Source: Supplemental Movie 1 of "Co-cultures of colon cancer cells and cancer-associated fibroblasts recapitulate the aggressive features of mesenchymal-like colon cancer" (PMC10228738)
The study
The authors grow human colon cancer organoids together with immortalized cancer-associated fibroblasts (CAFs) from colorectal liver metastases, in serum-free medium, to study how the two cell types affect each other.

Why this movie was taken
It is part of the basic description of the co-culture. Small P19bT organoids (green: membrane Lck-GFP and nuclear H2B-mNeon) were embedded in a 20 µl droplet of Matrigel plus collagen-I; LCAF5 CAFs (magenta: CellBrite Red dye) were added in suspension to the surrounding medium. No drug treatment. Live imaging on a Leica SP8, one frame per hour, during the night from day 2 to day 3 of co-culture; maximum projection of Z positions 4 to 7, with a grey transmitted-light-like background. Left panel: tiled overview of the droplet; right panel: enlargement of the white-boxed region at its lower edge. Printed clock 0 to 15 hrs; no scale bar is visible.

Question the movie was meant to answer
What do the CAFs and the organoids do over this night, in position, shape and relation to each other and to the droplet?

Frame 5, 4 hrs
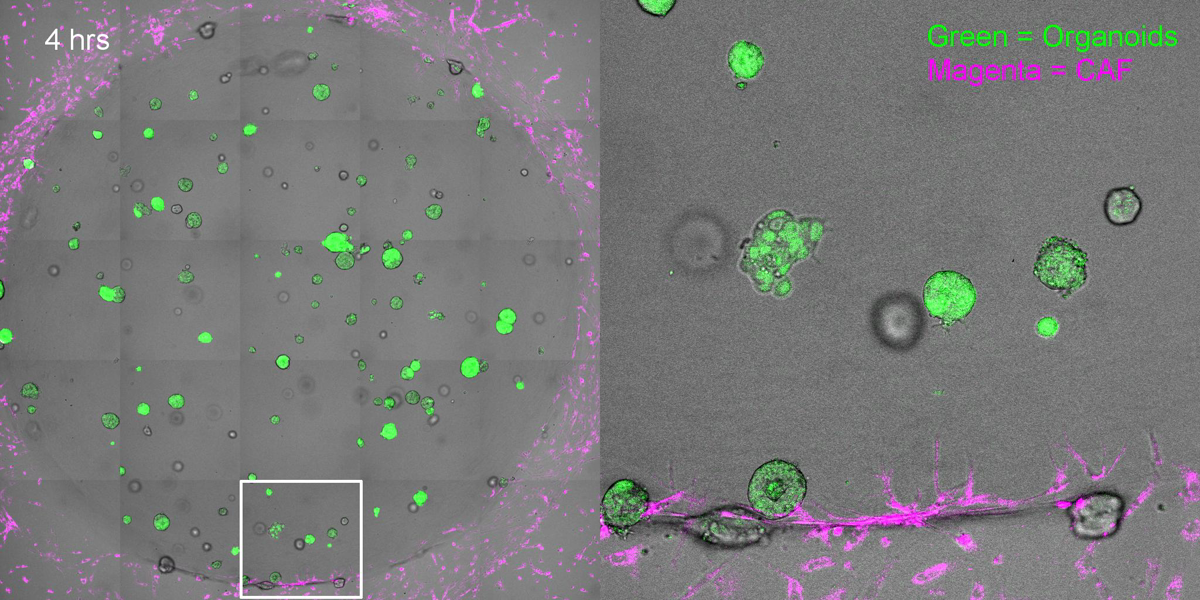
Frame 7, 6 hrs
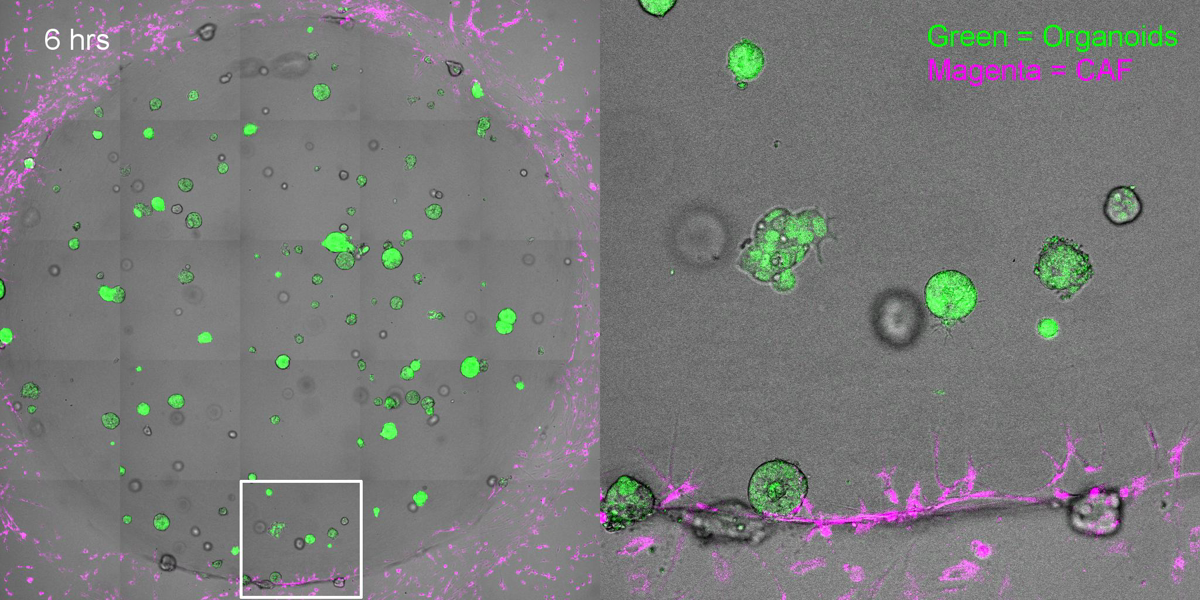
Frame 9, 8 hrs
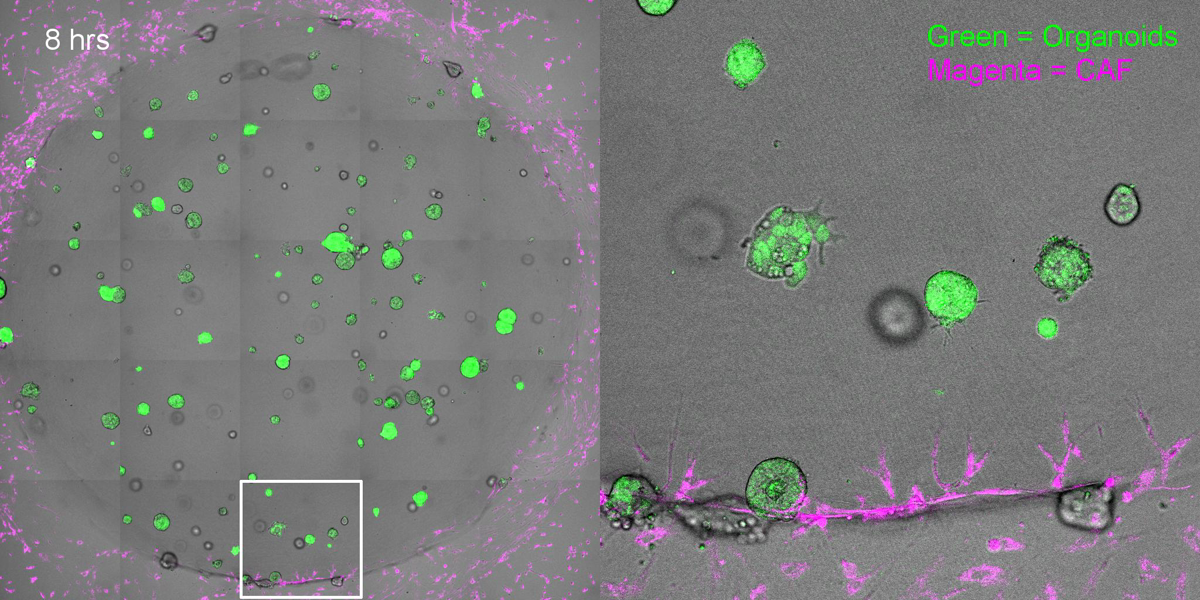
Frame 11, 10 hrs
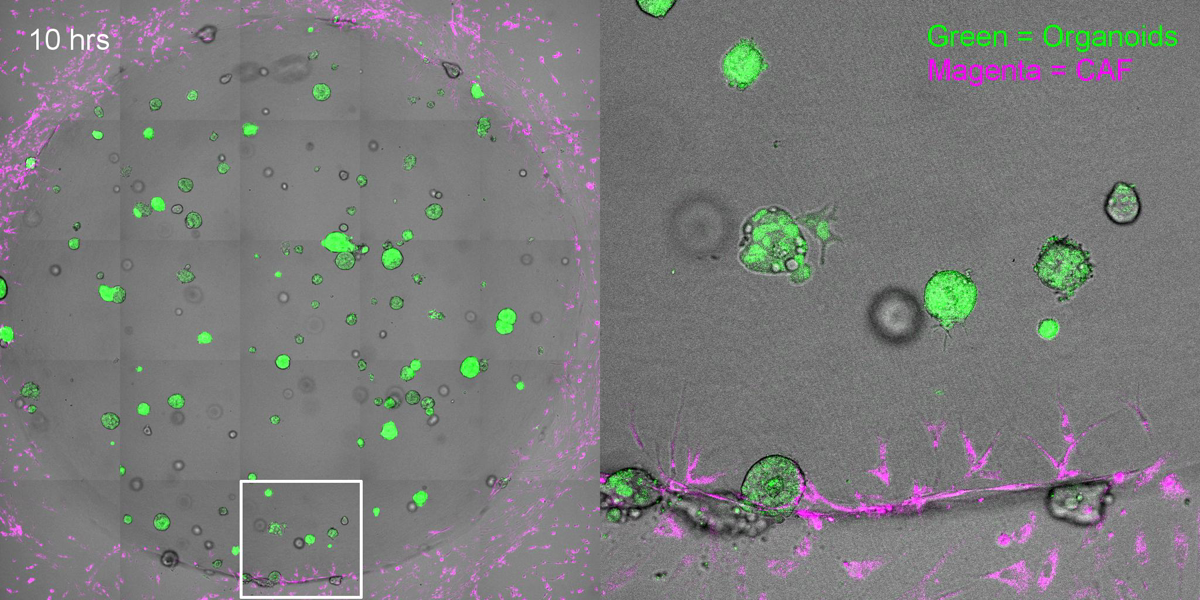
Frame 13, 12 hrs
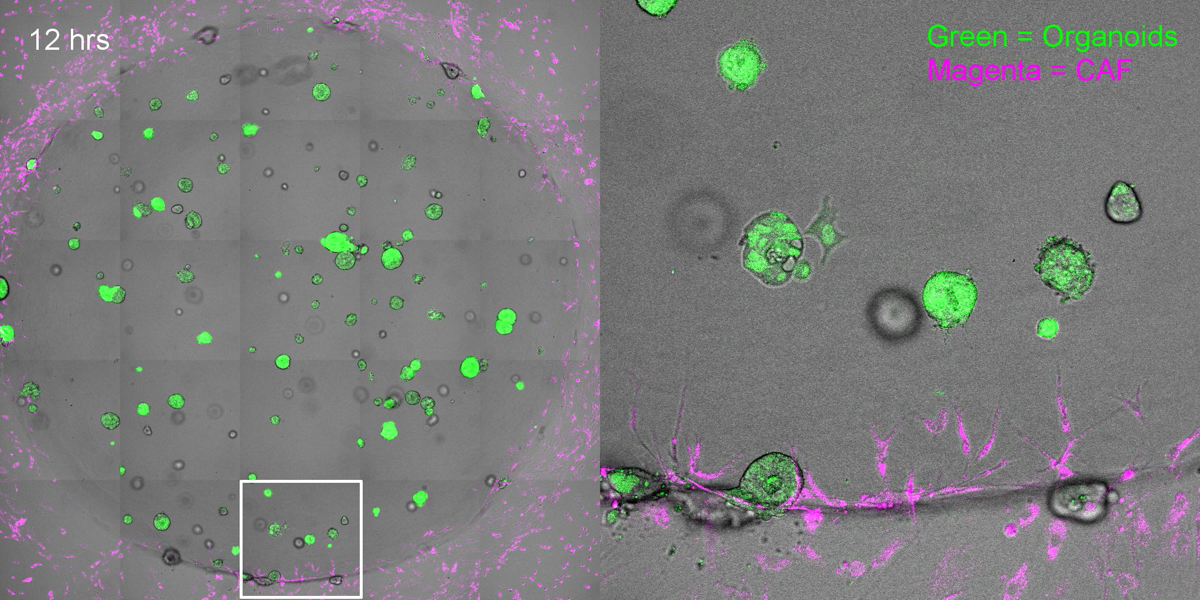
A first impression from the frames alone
One carcinoma cell leaves its organoid, loses contact, and repeatedly reaches back. Seen: a cell with a single H2B-bright nucleus grows a spiky front from 3 hrs, is drawn out on a narrow neck by 8 hrs, shows a gap at 11 hrs, touches at 12 hrs, stands apart at 13 to 14 hrs and points an arm back at 15 hrs. Inference: single-cell dissemination with reversible adhesion, instead of a one-way escape or collective strand. It happens away from CAF contact, so secreted factors, collagen or an intrinsic partial EMT state are all possible. A thin link outside the projected planes could remain.

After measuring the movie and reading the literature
A cancer cell leaves its organoid, reaches back
In one movie, one tumour cell crawls out of a small colon cancer organoid, stands apart from it in two hourly frames, and an hour later points an arm that ends at, or within a few micrometres of, the organoid; similar behaviour was filmed earlier in mouse breast organoids made to express Twist1.

What cannot be tested comes first. There is one movie, no mono-culture control, no full Z-stack, no adhesion or EMT marker. The claim rests on one cell, from one of four organoids inspected close up, with one secure separation and one approach back.

Colon cancer organoids usually stay as tight balls. Here a cell at the right edge of a lobed organoid lies inside a smooth outline for the first two hours, puts out spikes from 3 h, is drawn out on a neck by 8-10 h, and at 13-14 h stands apart, spindle-shaped. Its nucleus is followed from 1 h, and it carries the organoid label and no CAF dye, so it is a carcinoma cell of this organoid.

The separation is real in the planes shown: a gap of about 15-29 micrometres by two thresholds. The green level linking cell and organoid falls to 2.1 and 1.5, background, while an attached bud on the same organoid stays joined in 8 of 8 frames. The transmitted image shows plain background between two rims.

The return is weaker. At 15 h a new arm points at the organoid, but the linking green is 12.0 against a background maximum of 7.2 and 47 for the attached bud, a 3 pixel gap remains at a stricter threshold, and a bright rim lies between them. It is contact or near-contact; adhesion is not shown. The 11 h gap and 12 h touch may be one continuous contact, so 'repeatedly' fails. The organoid also takes part: it rounds up as the cell leaves and moves its edge out 5-6 pixels at 15 h while the nucleus comes back about 5.

Cause is open. The nearest labelled CAF is about 240 micrometres away at 15 h, so touch by a labelled CAF is excluded in these planes, but secreted factors, collagen and intrinsic state are not separated. The three neighbours show spikes or fuzzy margins but lose no cell.

The source paper uses the movie for CAF entry. Figure 2C shows the cell at 15 h without comment. Figure 3 gives a low-CDH1, high-vimentin cluster at day 8, enriched in co-culture but present in mono-culture, not tied to any imaged cell. Figure 4 and S2, S3, S5 do not address it.

Single-cell exit of human colorectal organoid cells without CAFs is published, and in Twist1-driven mouse breast organoids just-detached cells regain contact in many examples. What is left as new is one unforced colon example: a new case of a known kind.

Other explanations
1. Thin bridge outside Z planes 4-7 or below resolution: about 20%. For: limited-depth projection, compression blocks, hourly frames. Against: green at background and plain transmitted background at 13-14 h. 
2. Organoid rounds up and leaves an anchored cell behind: a contributor; about 15% as main cause. For: from 9 to 13 h the edge moved in about 9 px while the nucleus moved about 3 px. Against: the nucleus had moved about 15 px outward before that and led with spikes. 
3. 15 h arm merely passes close, no adhesion: about 60%, not separable at this resolution. 
4. CAF, or cell from another organoid: under 3%. 
5. Drift, focus or splice artefact: under 3%. 
6. CAF-secreted signal as cause: not testable; no labelled CAF within about 240 µm in these planes, no control movie.

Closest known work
PMC5051642 (opened): closest. Mouse mammary organoids with induced Twist1: cells that had just detached 'initiated rear protrusions and reestablished contact', often retained (n=35 cells, 18 organoids). Same: leave, detach, reach back. Differs: breast, forced Twist1, no CAFs, and contact there was shown. 
PMC12644670 (opened): human CRC organoids in patient ECM; time-lapse of single-cell dissemination and tip-like protrusions, read as partial EMT, not seen in basement-membrane extract. Differs: no return in the passages read. 
PMC4673294 (opened): HCT116/SW620 spheroids in collagen I; single cells or small groups leave, E-cadherin kept. Differs: cell lines, no return in the passages read. 
PMC8897192 (opened): TGF-beta gives collective invasion; cites Giampieri 2009 on reversible single motility (not opened). 
PMC10141529 (opened): CRC organoid/fibroblast co-culture; detached cells counted for fibroblasts only in the passages read. 
Left as new: one unforced example in a human CRC organoid within a CAF co-culture.

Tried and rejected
Drift or splicing and CAF identity rejected. Drift from single neighbouring objects disagreed by up to about 15 px in y because those objects change themselves, so edge and nucleus positions share one imperfect correction and only their differences in x (where it is small) are used. Counting events in the overview failed on resolution. The 11 h gap was dropped as a secure separation. The bridge test did not prove contact at 12 or 15 h. Searches: of the papers opened, only PMC5051642 was found to describe detached cells regaining contact.

